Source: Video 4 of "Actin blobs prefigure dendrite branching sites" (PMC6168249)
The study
The authors image F-actin live in the dendrites of class IV dendritic arborization (da) sensory neurons in intact Drosophila larvae, and ask how actin in the dendritic shaft behaves and how it relates to changes in dendrite shape.

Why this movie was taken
It is part of the basic description of F-actin in dendrites of control neurons, without any mutant or knockdown. Green is LifeAct, a fluorescent F-actin probe expressed with ppk-GAL4; brighter green means more F-actin. The neurons also carry a red membrane marker (CD4-tdTomato), but it is not shown here. Larvae were probably early third instar (about 72 h after egg laying), mounted alive for confocal imaging. Single panel: a short stretch of dendrite running vertically. Which end faces the cell body is not stated. A clock in seconds is printed in red, from 0 to 150 s; with about 9 distinct images, the interval is roughly 20 s (inferred). The red line is presumably a scale bar; its length is not given.

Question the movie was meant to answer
How does the F-actin signal in the dendrite change in position, shape and brightness over time, if at all?

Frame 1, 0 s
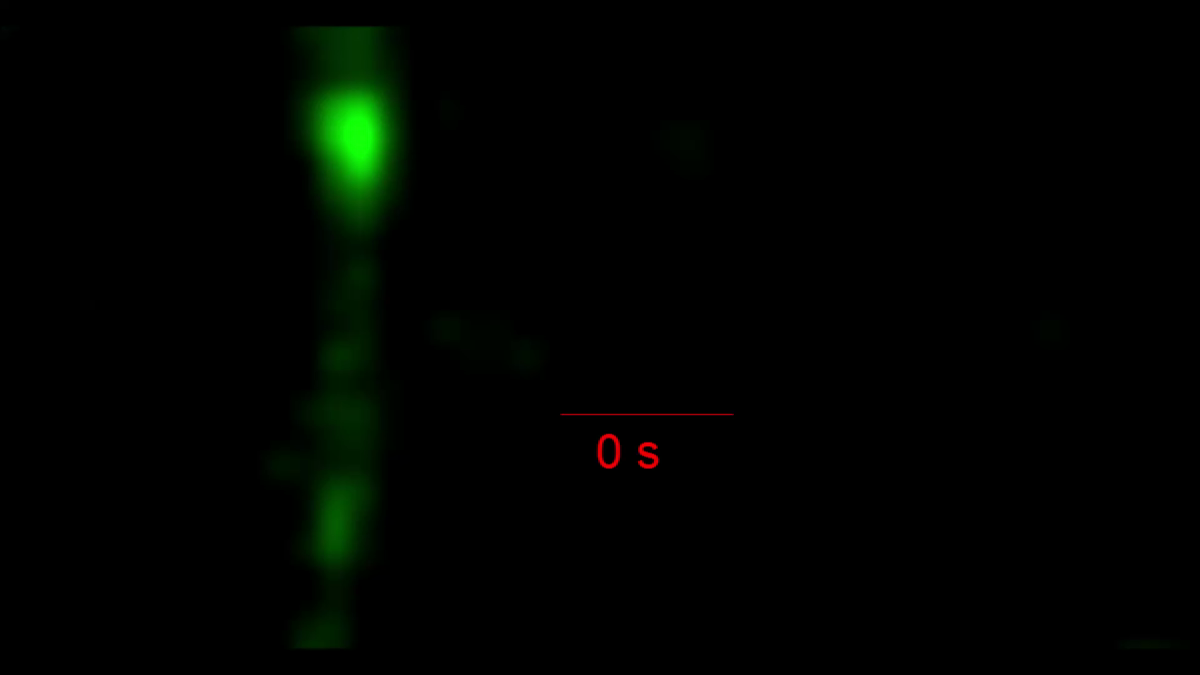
A class IV da neuron spreads a highly branched sensory arbor beneath the larval epidermis, where it detects noxious stimuli. Microtubules support its main dendrites, while F-actin is known from other work to dominate in fine terminal branches and to drive the filopodium-like sprouts that begin new ones. Actin also lies within the shaft, where filaments can be nucleated, elongated, severed and recycled within seconds to minutes. The experiment asks whether this shaft actin stays put or reorganises, and whether it foreshadows changes in dendrite shape.

At the start, the shaft holds its F-actin very unevenly. LifeAct reports one dense accumulation near one end of the stretch, tapering along the dendrite into a sparsely labelled segment with faint puncta; a weaker, elongated patch sits toward the other end. The strong patch could be a site of local polymerisation, a collection of pre-existing filaments, or actin at a branch base or swelling. A single time point cannot separate these, and without the membrane channel a locally thicker dendrite could also raise the signal. No clear, strongly labelled side branch leaves the shaft here, although faint spots lie beside it. The next frames will show whether the dense patch stays, dissolves or travels.

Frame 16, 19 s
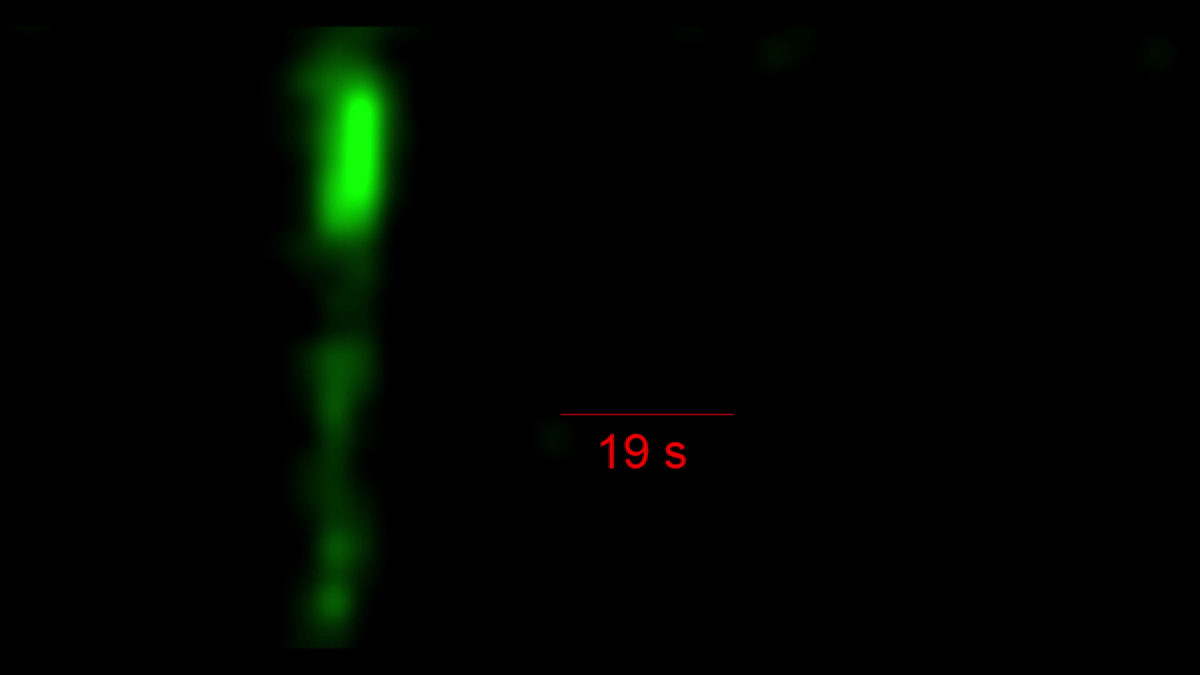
The shaft's F-actin reorganises within 19 s. The dense accumulation lengthens along the dendrite: its LifeAct-rich core more than doubles in length, extending mainly into the sparsely labelled segment, while its opposite edge also reaches back, about a third as far. The patch has therefore grown in both directions, unequally, rather than shifted as a unit. Net polymerisation, strongest on the advancing side, is a likely cause, but existing filaments sliding or spreading along the shaft could look the same. The longer saturated core suggests some filament gain, since simple spreading should dilute the signal.

Elsewhere, F-actin rises in the middle of the stretch, where there were only faint puncta, while the elongated patch near the far end gives way to smaller puncta. Local assembly and disassembly or movement of filaments could explain this, and one interval this long cannot link individual patches. Opposite changes along one shaft argue against a uniform focus or brightness shift. The faint spots beside the dendrite have gone and were probably background rather than branches.

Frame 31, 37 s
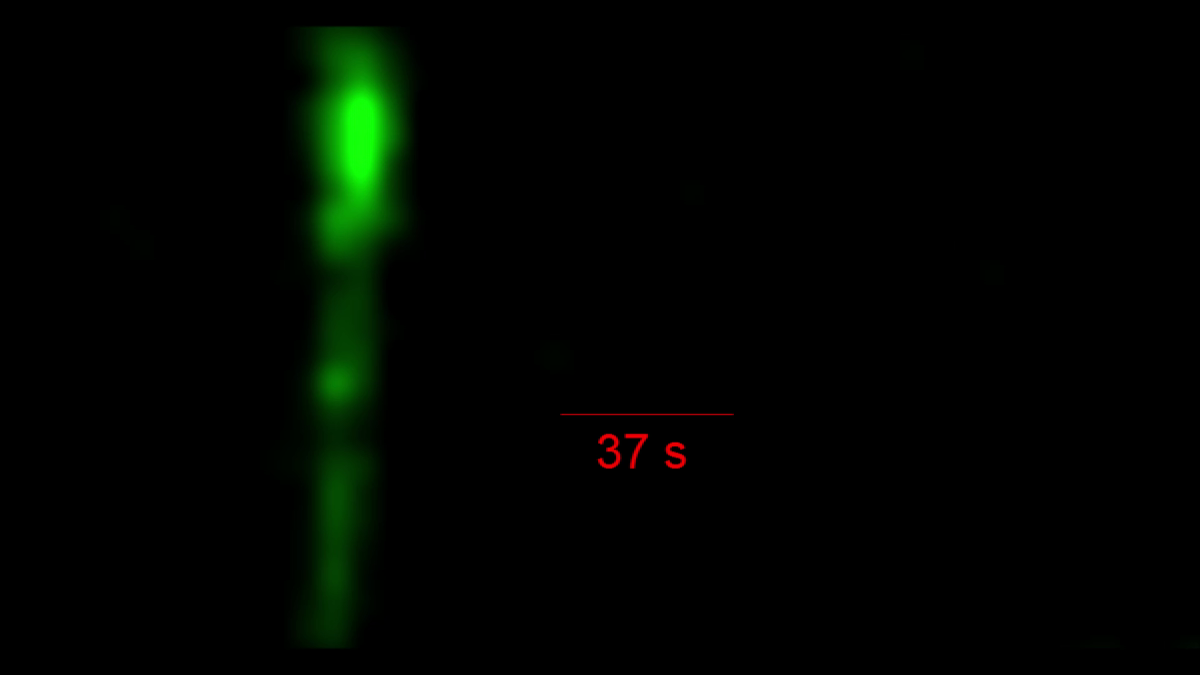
The main F-actin accumulation is now redistributing along the shaft rather than simply growing. Its dense core shortens on the side that had been advancing, leaving a weaker lobe whose outer edge reaches slightly farther into the sparse segment, while LifeAct signal also rises behind the core. Filaments probably disassembled or thinned out near the former front while others assembled or spread beyond it. Because the core looks saturated, its total filament content cannot be judged. The core's other edge stays put, so the structure still has not travelled as a unit.

Farther along, F-actin fills in the gap beyond the lobe, the broad middle patch becomes a compact punctum, and the two distal puncta give way to a more continuous, faint signal. Such short-lived puncta fit rapid local turnover, though small filament movements or focus changes could contribute. The lobe is slightly wider than the adjoining shaft, but no side branch emerges.

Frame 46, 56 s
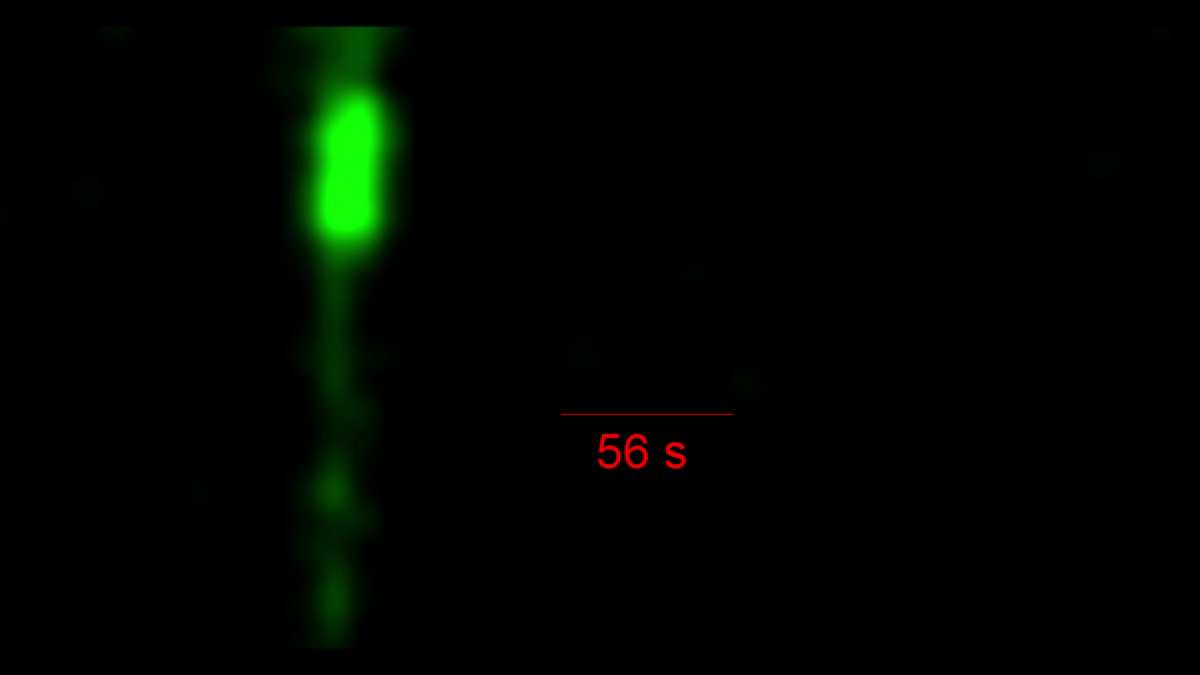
The dendrite's F-actin now concentrates into one larger, denser accumulation. LifeAct fills the weaker lobe ahead of the former core, so the saturated core becomes about half again as long and more than half again as wide. The patch's outline at half brightness widens by only about a tenth, so the change is mostly denser F-actin within a similar width of shaft rather than clear swelling. The front ends only slightly beyond the lobe's earlier limit, while the outer margin of the rear draws in by a similar small amount. The core's retreat by 37 s was therefore temporary: the patch is regrowing in the same direction, probably by net polymerisation in the lobe or by compaction of filaments from its margins.

Meanwhile the shaft ahead loses F-actin: the middle punctum disappears and the segment thins to a faint strand with weak puncta farther along. Behind the core, signal drops only in the stretch next to it and is unchanged farther back. Filaments may be drawn in from these flanks, or disassembly there may free monomers for local assembly; the frames cannot tell which. A focus change could sharpen the strand and exaggerate the contrast. No branch emerges.

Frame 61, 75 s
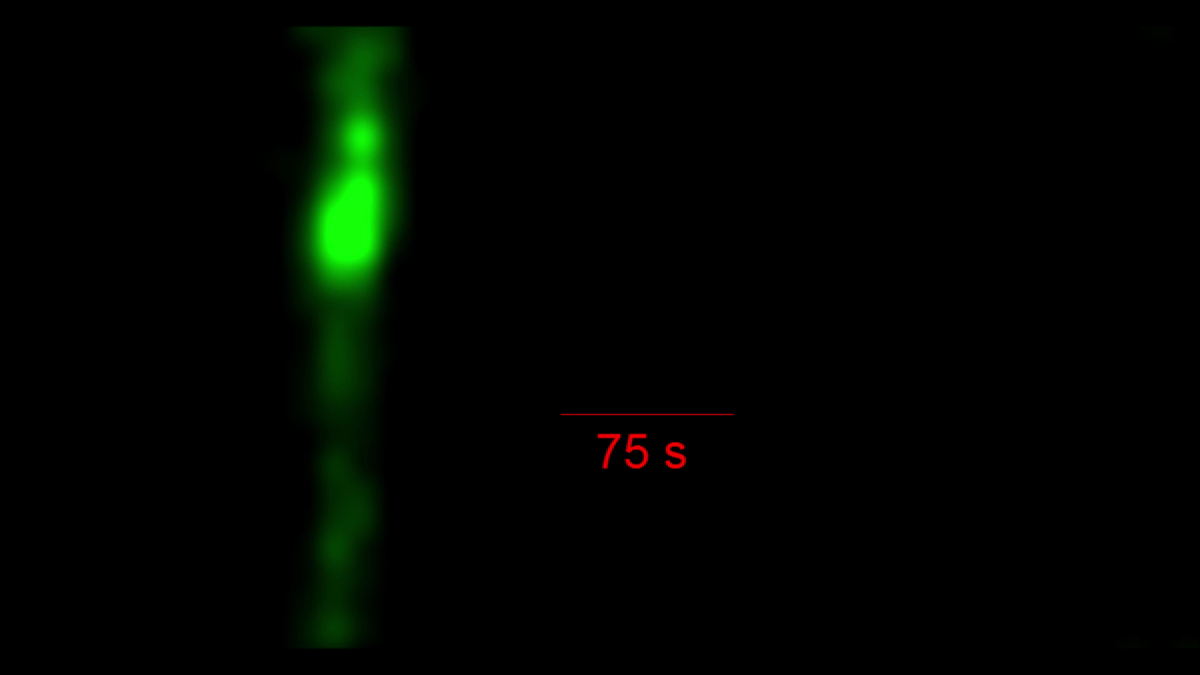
The F-actin accumulation now shifts along the shaft, because its rear loses F-actin while its front keeps advancing. For the first time the rear edge of the dense core gives way substantially, leaving a small LifeAct punctum joined to the core by a weaker bridge, while the front moves about half as far into the sparse segment. The core is therefore shorter as well as displaced. Assembly at the front with severing or depolymerisation behind, a treadmilling-like process, would explain this; sliding filaments could contribute, but the punctum left behind suggests that not everything moved together.

Ahead of the core, F-actin partly recovers as the thin strand becomes broader and more diffuse and the farther puncta rearrange, so the depletion there at 56 s was brief, or partly a focus effect. The shaft farther behind, beyond the punctum, hardly changes. The shaft still bears no visible new branch, so the advance so far reorganises actin without evident outgrowth.

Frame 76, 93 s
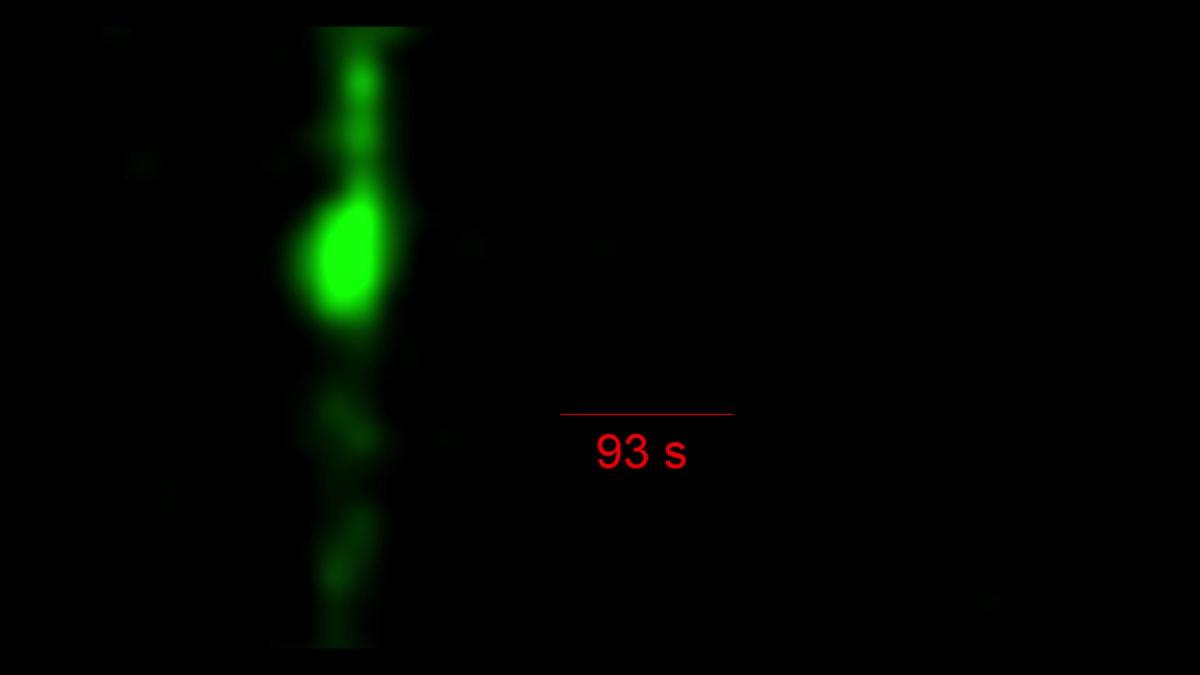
The F-actin accumulation is now travelling along the shaft: its rear and front edges both move in the direction of the earlier advance, while the dense core keeps roughly its length. This strengthens the case for assembly ahead balanced by disassembly behind, although contractile or sliding transport of existing filaments would also carry the patch forward. Behind it, the bridge has weakened and the punctum left at 75 s has dimmed, while another punctum appears farther back along a narrower strand. The leftover filaments are therefore probably being disassembled or redistributed, rather than following the core.

The accumulation also bulges to one side, with LifeAct reaching beyond the neighbouring shaft's outline. This could be a local swelling or an early protrusion, but it is broad and rounded, with no filopodium-like extension, and the membrane is not shown. Ahead, the shaft's faint F-actin breaks into separate weak patches, so the advance does not simply fill a continuous actin track.

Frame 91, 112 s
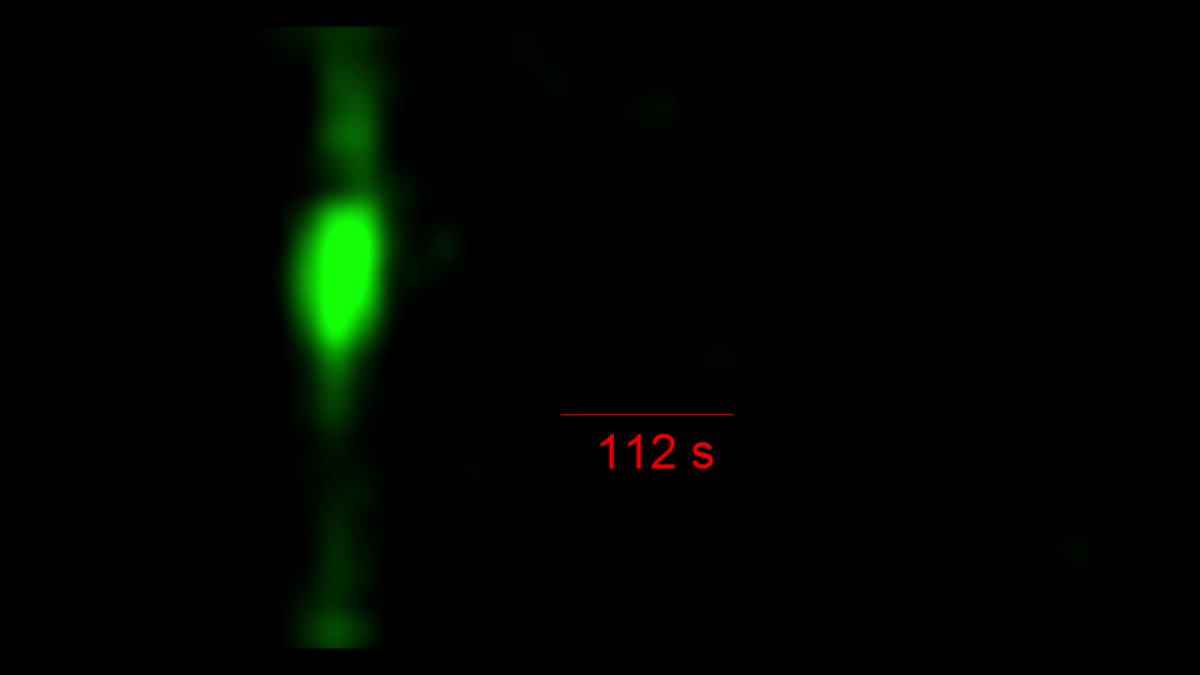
The F-actin accumulation keeps advancing, with its front moving farther than its rear. The dense core lengthens by about a quarter as its front extends into the sparse segment, at close to the pace of the previous interval, and sends a tapering, weaker LifeAct extension farther along the shaft. Its rear follows by a smaller distance. Front and rear are therefore not tightly coupled: the front has advanced fairly evenly since 56 s, whereas the rear first moved sharply and now lags. Local assembly and disassembly could explain this more easily than steady transport of a bundle of fixed length, but filaments sliding forward could still contribute to the taper.

Behind the core, the shaft loses F-actin, as the puncta seen at 93 s give way to a weaker, more diffuse signal and the rear boundary sharpens. Those leftover filaments probably depolymerised or dispersed, although slight defocus there would also blur them. Ahead, the weak patches fade beyond the taper, and a new faint patch appears at the far end. The sideways bulge has not grown into a protrusion, and the very faint spot beside the core is no clear branch.

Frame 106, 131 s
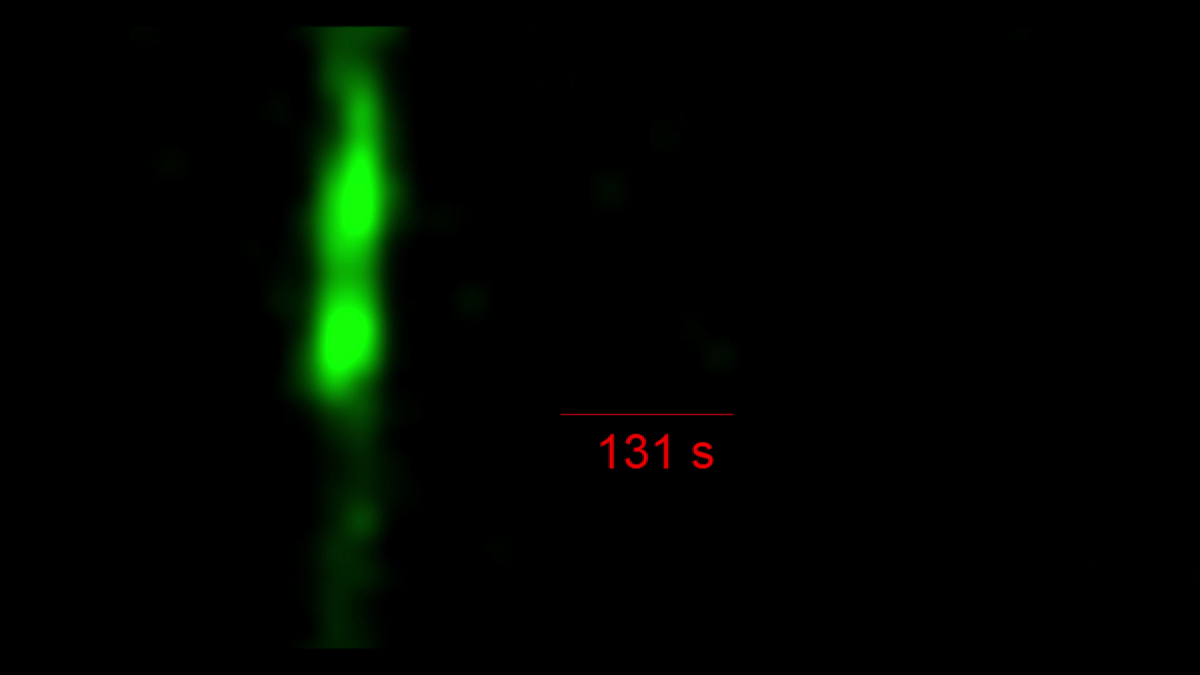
The F-actin accumulation splits in two, with one part continuing the advance and the other spreading back along the shaft. The front core moves farther into the sparse segment, while a second core straddles the former rear boundary and tapers into a strand well behind it. Between them, where the core was densest at 112 s, LifeAct drops to a weaker bridge. Filaments probably disassembled or were severed there while others assembled on both sides, although one mass pulled apart in opposite directions could look similar. Drift of the dendrite could not produce this pattern.

The regained signal behind means that one-way treadmilling of a single patch, favoured earlier, is too simple: the front advances, but the rear can also regrow. Ahead, the tapering extension has largely gone and only a faint punctum stands out. The former sideways bulge has narrowed at the bridge and no branch has emerged, so it was probably a transient actin-rich widening.

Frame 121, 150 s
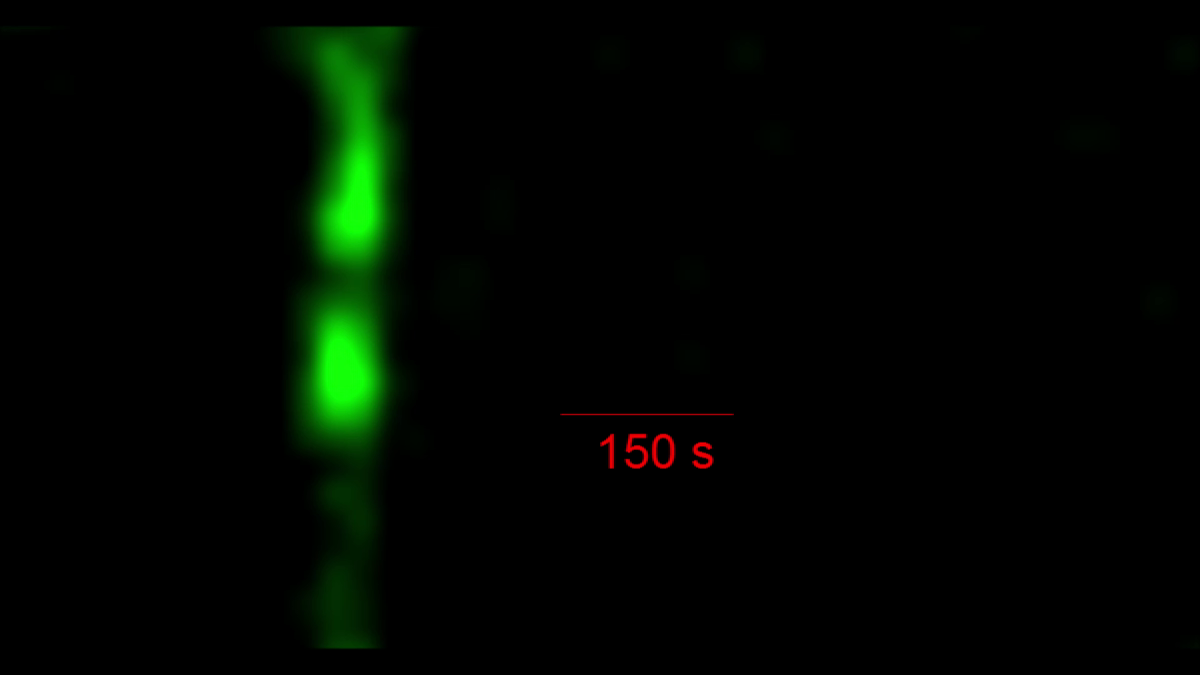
The two F-actin accumulations now draw farther apart, but stay connected. The bridge between them loses about half of its LifeAct signal, leaving a link that is still brighter than the sparse shaft ahead, so filaments there were probably severed and depolymerised or drawn into the neighbouring masses. The front accumulation moves farther into the sparse segment, with both edges advancing and its dense core about the same length. The rear one stays nearly in place, its leading edge slightly drawn back. Unequal movement of the two rules out drift of the whole dendrite; assembly ahead with disassembly behind, or transport of a coherent filament mass, could carry the front one.

F-actin also strengthens and broadens behind the rear accumulation, while ahead the lone punctum gives way to weak patches. Over 150 s, then, shaft actin grew, travelled and began to split within a dendrite that formed no visible branch. In class IV da neurons studied elsewhere, moving F-actin patches can mark later branch sites, especially when they stall, but most do not yield a branch (PMC8534399). Whether these would needs longer imaging with the membrane marker.

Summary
Within the dendritic shaft of this class IV da neuron, F-actin forms a dense local accumulation that rebuilds itself over tens of seconds. From 0 to 56 s the LifeAct-rich patch grew mainly toward the sparsely labelled segment, with a brief shortening of its core at 37 s, while its rear edge reached back a little and then returned. At 75 s the rear gave way, leaving a punctum behind, and by 93 s both edges were advancing. At 112 s the front extended again while the rear followed by less. By 131 s the accumulation was dividing, and by 150 s two masses were joined only by a weakened link, the front one farther along and the rear one nearly stationary. Weaker puncta elsewhere appeared and vanished between frames. Actin assembly at the front with severing and depolymerisation behind may drive this, although sliding or transport of filaments could contribute and the movie cannot separate them. No branch became visible, so the shaft remodels its actin without obvious outgrowth during this period.

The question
The movie clearly shows that shaft F-actin changes in position, shape and brightness. The main accumulation advances along the dendrite (compare 0, 75 and 150 s), its front by about 1.4 bar lengths overall and, after 56 s, by a fairly even 0.2 bar length per interval. It elongates, widens, tapers and begins to split (37, 56, 112, 131 and 150 s). The saturated area enlarges by 56 s and 112 s, and the flanks brighten and dim. Total F-actin is only partly answered, because the core is saturated and focus may vary. The mechanism and direction relative to the cell body remain unknown. Other work reports F-actin patches moving both ways in these dendrites and sometimes preceding branches (PMC8534399). A link to branching is not tested here: no branch appears, and one stretch without its membrane marker cannot settle it.

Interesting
1. The rear mass at 150 s lies close to where the core sat at 75 s. That shaft site may re-start assembly, as in an excitable actin wave, or some filaments may have stayed behind. Confidence: moderate for the position, low for the cause. Test: faster imaging with photoconvertible actin, to separate old filaments from new.

2. F-actin ahead of the core falls as the core enlarges at 56 s, then partly recovers by 75 s; behind the core, only the stretch next to it dims. Accumulations may compete with nearby filaments for monomers or regulators. Confidence: low, since focus could contribute. Test: unsaturated z-stacks with a soluble volume marker, then reduced cofilin or profilin.

3. Front and rear follow different courses: after 56 s the front advances almost evenly, while the rear moves sharply at 75 s and lags at 112 s. Separate regulation of assembly and disassembly could produce this. Confidence: moderate for the pattern, low for the cause. Test: kymographs at 1–2 s intervals in control neurons and after reducing Arp2/3, formins, cofilin or myosin II.

